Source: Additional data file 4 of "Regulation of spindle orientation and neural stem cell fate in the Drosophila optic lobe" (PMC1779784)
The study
The authors use molecular markers, live imaging, marked clones and misexpression of the spindle-orienting protein Inscuteable to study how progenitor identity relates to spindle position and mode of division in the developing larval optic lobe of Drosophila.

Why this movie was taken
It is one of the live recordings of progenitor divisions. It follows a neuroepithelial cell of the outer proliferation centre (OPC) in a dissected late third-instar brain kept in culture medium and filmed by confocal microscopy. The driver GAL4 c855a expresses two markers in OPC progenitors: Pon-GFP (green), a tagged Partner of Numb protein that shows where this cortical protein lies in the cell, and H2B-mRFP1 (red), a histone that marks the chromosomes and nuclei. No experimental perturbation is described. Single panel, 30 frames; the printed clock runs from 0 to about 22 min 24 s, so about 46 s per frame if evenly spaced. Scale bar 10 µm. The followed cell is not marked in the two frames available, and the tissue orientation is not stated.

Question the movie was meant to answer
Where is Pon-GFP while an OPC neuroepithelial cell divides, and how is it distributed between the two daughter cells?

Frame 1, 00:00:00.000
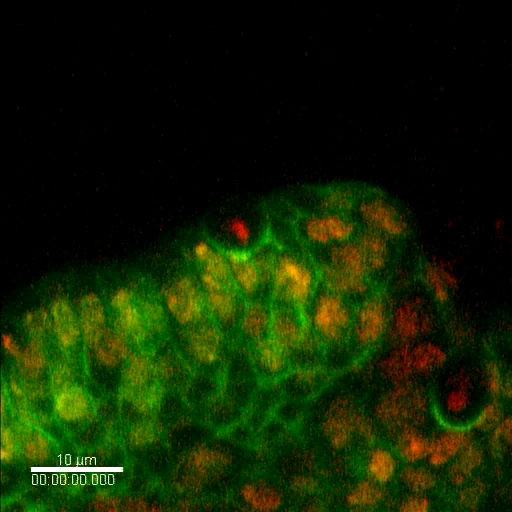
The outer proliferation centre is a columnar neuroepithelium in the larval optic lobe that enlarges its progenitor pool before producing medulla neuroblasts. From other work, its cells expand by symmetric division before converting (PMC4958324), usually rounding up apically with the spindle in the plane of the sheet. Neuroblasts instead align the spindle apicobasally, so the basal crescent of Pon, an adaptor for the fate determinant Numb, goes to one daughter (PMC5821850). The movie therefore asks whether an epithelial cell polarises Pon, and whether its cleavage splits that pool or gives it to one side.

Most cells here are in interphase, packed in tall columns with diffuse H2B-mRFP1 nuclei at several depths; Pon-GFP outlines their borders and also overlaps many nuclei. One cell at the outer, presumably apical, surface is in mitosis: it has rounded up, its chromatin is compact, and Pon-GFP is concentrated on its inward, presumably basal, cortex. Its chromatin mass is longest obliquely from the apical toward the basal side, which could be a metaphase plate seen edge-on, with a spindle lying roughly in the plane, but one optical section cannot settle this. It is probably the followed cell. A second rounded cell, outside the columnar array, also has a strong Pon-GFP crescent beside compact chromatin. A fainter H2B mass lies about 2.5 µm away on the side opposite the crescent, so this cell may already be in early anaphase along its Pon axis, as a neuroblast would be; its identity is unmarked.

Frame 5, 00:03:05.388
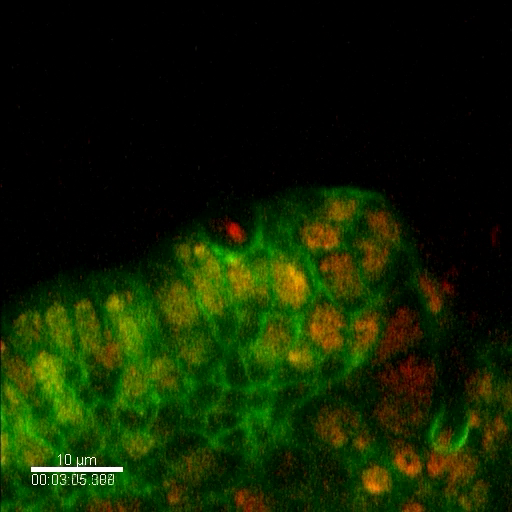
The rounded cell outside the columnar array is probably completing an asymmetric division, which strengthens its reading as a neuroblast. Its chromatin moves into the Pon-GFP crescent over the first minute and a half, then becomes fainter and more diffuse. Meanwhile the broad crescent deepens into a narrow cup around that chromatin. This fits anaphase and telophase, in which the spindle delivers one chromosome set to the Pon-rich pole and cytokinesis pinches off a small, probably ganglion mother, cell that inherits Pon. The fainter mass on the opposite side, a possible sister set, is lost from the section by 46 seconds and the furrow is not clear, so focal drift could account for part of the narrowing.

The epithelial cell has not divided. Its chromatin stays as one compact mass, changing apparent tilt by some 30 degrees without separating, as a metaphase plate rocking on its spindle might; in the fly wing disc too, spindle angle varies widely before anaphase (PMC4958339). Pon-GFP remains on its basal side, though slightly fainter, so this cell can polarise Pon before anaphase; how the daughters share it is still open.

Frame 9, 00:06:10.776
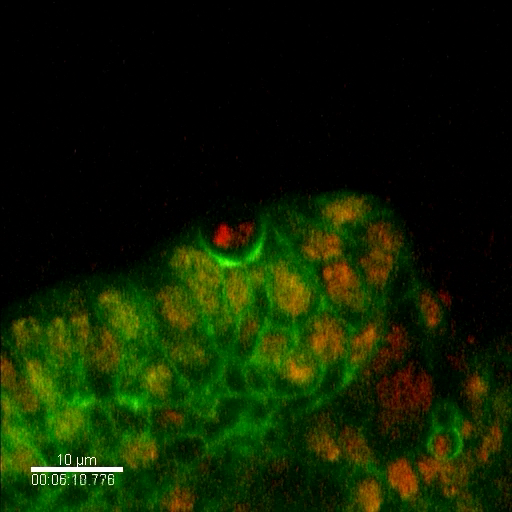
The epithelial cell strengthens its basal Pon-GFP domain and may now be starting anaphase. Pon-GFP returns as a sharp, continuous crescent around the inner half of the rounded cortex, so the earlier fading was not lasting loss of polarity; recruitment or a change in focal plane could explain the recovery. The chromatin stays a single tilted bar until after four and a half minutes, broadens, then appears as two unequal masses side by side along the epithelial surface. If these are separating chromosome sets, the spindle lies in the plane of the sheet and the crescent spans beneath both, almost evenly, so a furrow between them would split Pon. They are only about 2.7 µm apart, however, and a tilted metaphase plate could look similar.

In the probable neuroblast division, the Pon-GFP cup closes into a small ring around chromatin. This supports a small daughter having inherited the Pon-rich cortex, although its sibling remains unclear. A fainter Pon-GFP loop without chromatin joins the ring on the side where the rest of the dividing cell lay. A similar extension forms on the new ganglion mother cell in another neuroblast recording from this study, so it may be the small daughter's own cortex next to its sibling.

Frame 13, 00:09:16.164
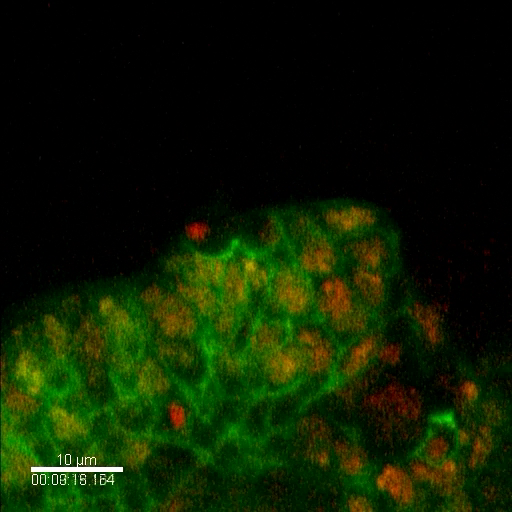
The epithelial cell goes through anaphase and begins cytokinesis, confirming that the paired chromatin masses were separating chromosome sets. They move apart along the epithelial surface, from about 2.7 to 8 µm, fastest at first and slowing by the end, as expected when spindle elongation finishes. The spindle therefore lies in the plane of the sheet. The inner set, toward the thick part of the epithelium, is fainter than the outer set on the free flank and probably sits partly outside the optical section.

Pon-GFP stays basal throughout. Its crescent first flattens as the cell lengthens, then folds outward into a cusp about midway between the two chromosome sets. The cleavage furrow is probably pulling this basal cortex toward the apical surface, as in other epithelia where furrows ingress mainly from the basal side. Pon-GFP lines both flanks of the cusp, so cleavage is bisecting the domain: polarity is present, but both daughters should inherit Pon. In this section the inner half holds up to two-thirds of the crescent in mid-anaphase but about half once the cusp forms, so no stable bias is shown. Separation is incomplete.

On the presumed ganglion mother cell, a bright Pon-GFP cap forms where the fainter loop was, on the side facing its sibling's former position. The ganglion mother cell in another neuroblast recording from this study forms the same cap after its ring closes, so this is probably inherited Pon gathering near the daughters' contact rather than another cell's crescent.

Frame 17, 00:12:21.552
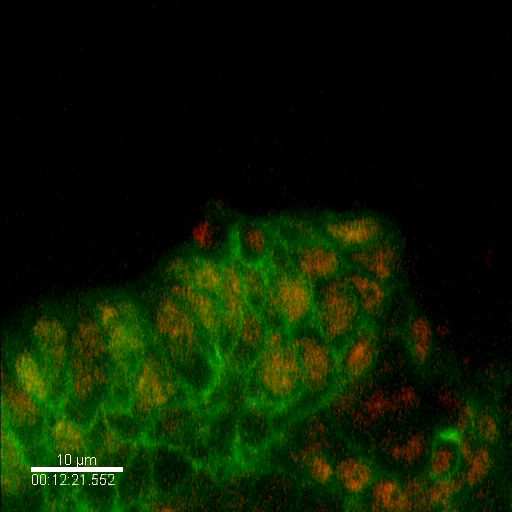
The epithelial cell is finishing cytokinesis and entering telophase. Its furrow carries the basal Pon-GFP cusp outward until, by about eleven and a half minutes, it is a straight partition between the daughters. Their chromatin draws back from about 8 to 6 µm apart, probably as the spindle disassembles and the daughters relax against each other. A faintly labelled dome bulges up to about 3 µm from the surface beside the furrow, over the outer daughter; it is probably a bleb of the apical membrane, as dividing cells often form while the cortex contracts. Both daughters thus stay at the apical surface, side by side. Pon-GFP lines their shared border and cups the inner daughter's basal side; it is fainter beneath the outer one. At ten minutes both sides had carried similar label. The outer chromatin dims as the inner one clears, so the section is probably moving toward the inner daughter and the difference cannot be read as unequal inheritance. The partition cannot be resolved into two membranes.

The cap on the presumed ganglion mother cell is brightest near eleven minutes. Close by, a large, weakly labelled nucleus appears as two roughly parallel masses about 5 µm apart. It was lobed and diffuse in the preceding minutes and never condensed, so this is probably a section through its lobes rather than anaphase.

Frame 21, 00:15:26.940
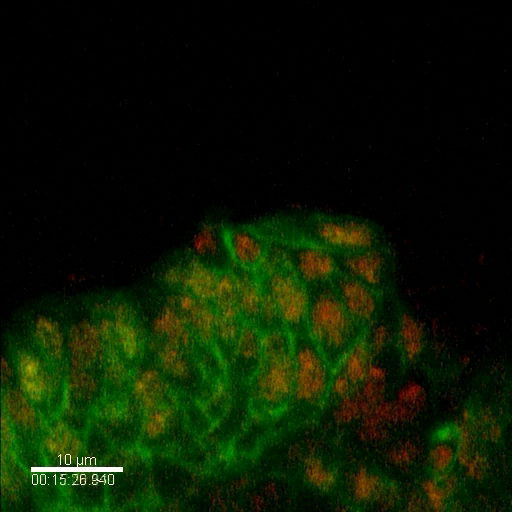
The epithelial daughters are settling into early interphase beside each other at the apical surface. Their nuclei draw closer, from about 6 to 4.5 µm apart, mostly in the first two minutes, continuing the earlier relaxation, and the apical bleb over the outer daughter subsides. The inner daughter's nucleus becomes larger, rounder and clearer, as expected when chromatin decondenses inside a re-forming envelope. Its sibling dims before partly recovering. As the inner set was the faint one in anaphase, a shift in section probably exaggerates the difference. Pon-GFP persists on the partition, which now leans with the cells, and continues around the inner daughter's basal side. A band of labelled tissue lies over the inner daughter's outer face, so its apical contact is no longer directly visible. The other daughter shows little Pon-GFP beyond the shared border, so equal inheritance remains unproven; its basal cortex may be out of focus.

The large weakly labelled nucleus near the presumed ganglion mother cell joins with neighbouring H2B signal into a lobed expanse about 9 µm across, still without compact chromosomes. It is probably an interphase nucleus, perhaps glial. The Pon-GFP cap on the presumed ganglion mother cell persists over its small rounded nucleus.

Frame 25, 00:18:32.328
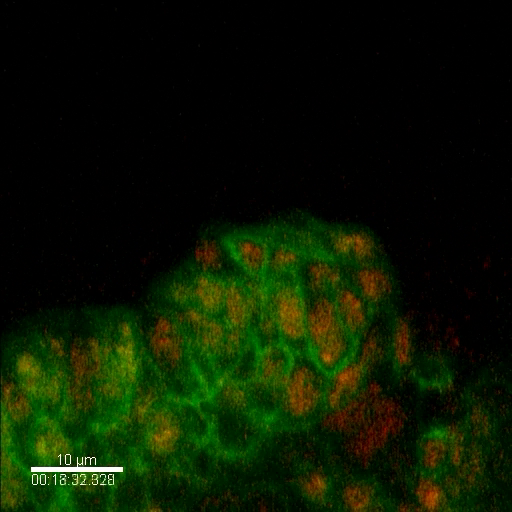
The two epithelial daughters remain side by side near the apical surface in early interphase, and the relaxation that drew them together has essentially stopped: their nuclei stay about 4.5 µm apart. The inner daughter tapers toward the surface. Its shared border and basal outline keep their Pon-GFP relative to the surrounding tissue, so the slight dimming is the general fading of label and is no sign that Pon is leaving the cortex. Its outline looks more even because label also increases along its outer face. That could be Pon spreading around the cell after mitosis, but the labelled tissue lying over this face cannot be separated from it. The sibling still has little other visible Pon-GFP, so inheritance by both is supported and equal shares are not.

The Pon-GFP cap on the presumed ganglion mother cell does fade, more than the surrounding tissue, perhaps as Pon disperses after mitosis or the cap leaves the section. Close by, a new Pon-GFP crescent appears from about 17 minutes, but without compact chromatin, so mitosis cannot be inferred. The large lobed nucleus fills into one diffuse expanse, as expected for an interphase nucleus. Several columnar profiles change shape or appear together, which points to a shifting section rather than coordinated nuclear migration.

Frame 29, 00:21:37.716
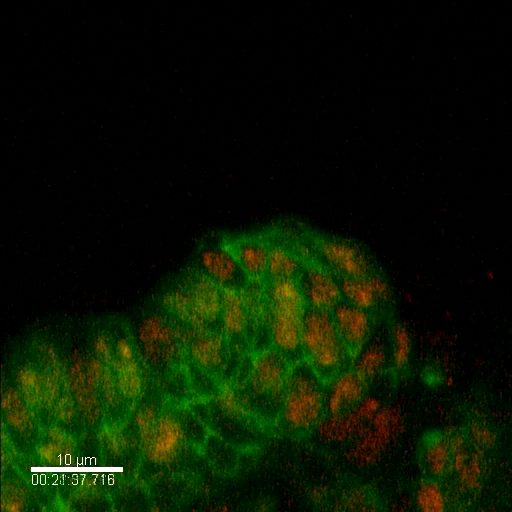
Both epithelial daughters remain near the apical surface as interphase neighbours. The outer daughter's nucleus becomes clearer and elongates obliquely toward its sibling, from about 2 to 3.5 µm long, so the two are now closer in brightness and their centres are just over 4 µm apart. The small approach comes with this change of outline, so nuclear reshaping or a changing section explains it better than movement of the cells. Their resemblance suggests that the earlier nuclear difference came largely from sectioning.

Pon-GFP stays strongest in a wedge at the apical end of the shared border, brightest around 20 minutes. The inner daughter's basal outline persists at least as strongly, relative to the tissue, as three minutes before, so loss of cortical Pon is not shown. The outer daughter shows a dark cytoplasmic gap with only faint Pon-GFP at its edge. The cleavage bisected the Pon domain, but equal shares remain unproven.

Near the presumed ganglion mother cell, the newer crescent sharpens, then shrinks to a compact spot. The earlier neuroblast crescent instead closed into a ring around chromatin; with neither ring nor chromatin here, the cell may simply be leaving the section.

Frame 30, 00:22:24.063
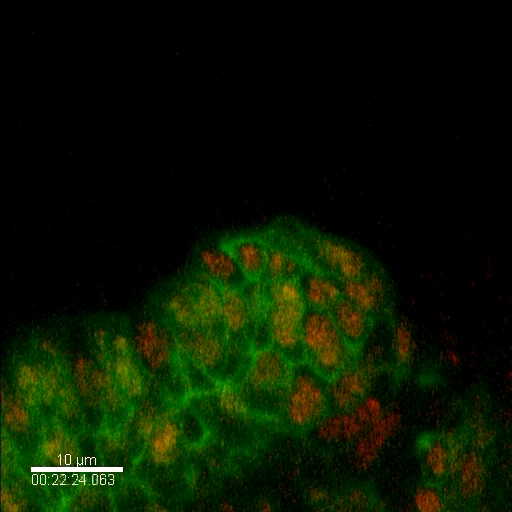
The two epithelial daughters stay side by side as interphase cells, with nuclei about 4 µm apart and each still centred about 3 µm below the outer surface, so the recording ends without either daughter leaving the apical side. Labelled tissue covers the inner daughter's outer face, so its apical contact is inferred. Pon-GFP remains on their shared border, strongest at its apical end, and still outlines the inner daughter's basal side. Several deeper nuclei and membranes change within these 46 seconds, so the section is still shifting. The outer daughter still shows little Pon-GFP beyond the border. The movie therefore supports a planar division that cuts through a basal Pon domain, with both daughters probably inheriting some, but not demonstrably equal shares.

Near the presumed ganglion mother cell, the compact Pon-GFP spot fades to a diffuse patch without visible chromatin, which favours a cell leaving the section over a second asymmetric division.

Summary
The outer proliferation centre is an epithelium whose progenitors, from other work, mostly divide symmetrically to enlarge their pool. At 0 min one mitotic cell lies rounded at the presumed apical surface, with Pon-GFP already concentrated on its basal cortex. Its H2B-labelled chromatin stays a single bar until after 4.5 min, then appears as two masses by about 6 min. These separate along the sheet to about 8 µm by about 9 min, so the spindle lies in the plane. The cleavage furrow folds the basal Pon-GFP domain toward the surface midway between the chromosome sets, forming a straight partition by about 11.5 min, while a short-lived bleb rises from the apical surface. The daughters' nuclei then draw together, to about 4.5 µm by 15 min and 4 µm at the end, and probably decondense while both cells stay near the apical surface. Both labels fade by about a third across the tissue; relative to that, the shared border and the inner daughter's basal outline do not lose Pon-GFP.

Meanwhile, a rounded cell outside the columns, probably a neuroblast, appears to divide asymmetrically in the first 3 min. By 6 min a small Pon-GFP ring encloses chromatin, presumably in its ganglion mother cell. By 9 min a bright Pon-GFP cap forms on the side that faced its sibling, as in another neuroblast division filmed for the study (Additional data file 3).

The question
The movie answers this partly. Pon-GFP localisation is clear: the cell holds it on the basal cortex before anaphase and through chromosome separation (0 and 6:10). The spindle lies in the plane of the sheet, and by 9:16 the furrow cuts into the Pon domain, with similar label on both flanks. At 12:21 the label lies on the partition, so both daughters probably inherit Pon, unlike the probable neuroblast, whose Pon-rich pole appears to enter one small daughter. Equal shares are not shown. From 12:21 the inner daughter's outline is better labelled, while the outer shows little Pon-GFP beyond the unresolved shared border, but the section shifts between them and cannot give totals.

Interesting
1. The cell polarises Pon basally without aligning its spindle to that axis. Cortical polarity and spindle orientation may be separately controlled. In neuroblasts an Inscuteable complex recruits Pins apically to turn the spindle (PMC4958339), so its absence could explain the planar spindle. The uncoupling is fairly certain for this cell; the cause is a guess, and in the wing disc adding Inscuteable did not change the division angle (same source). Imaging Pon, centrosomes and aPKC together, with and without Inscuteable, would test it.

2. The furrow appears to ingress mainly from the basal side, which could preserve apical junctions and keep both daughters in the sheet. I am moderately sure of the direction, because the apical membrane is poorly labelled. Imaging myosin II and E-cadherin in three dimensions would test it.

3. The daughters look unequal in Pon-GFP after cleavage, but probably because of sectioning. The inner half's share of the crescent goes from just under half to two-thirds and back to just under half between 6 and 10 min, and the brighter H2B set changes from the outer to the inner daughter. Biased inheritance remains possible with low confidence. GAL4-driven Pon may also alter the cortex it reports, as overexpressed Pon relocalises another protein in sensory precursors (PMC2516928). Whole-volume measurement of endogenous Pon and Numb in many sister pairs, followed by tracking their fates, would test it.

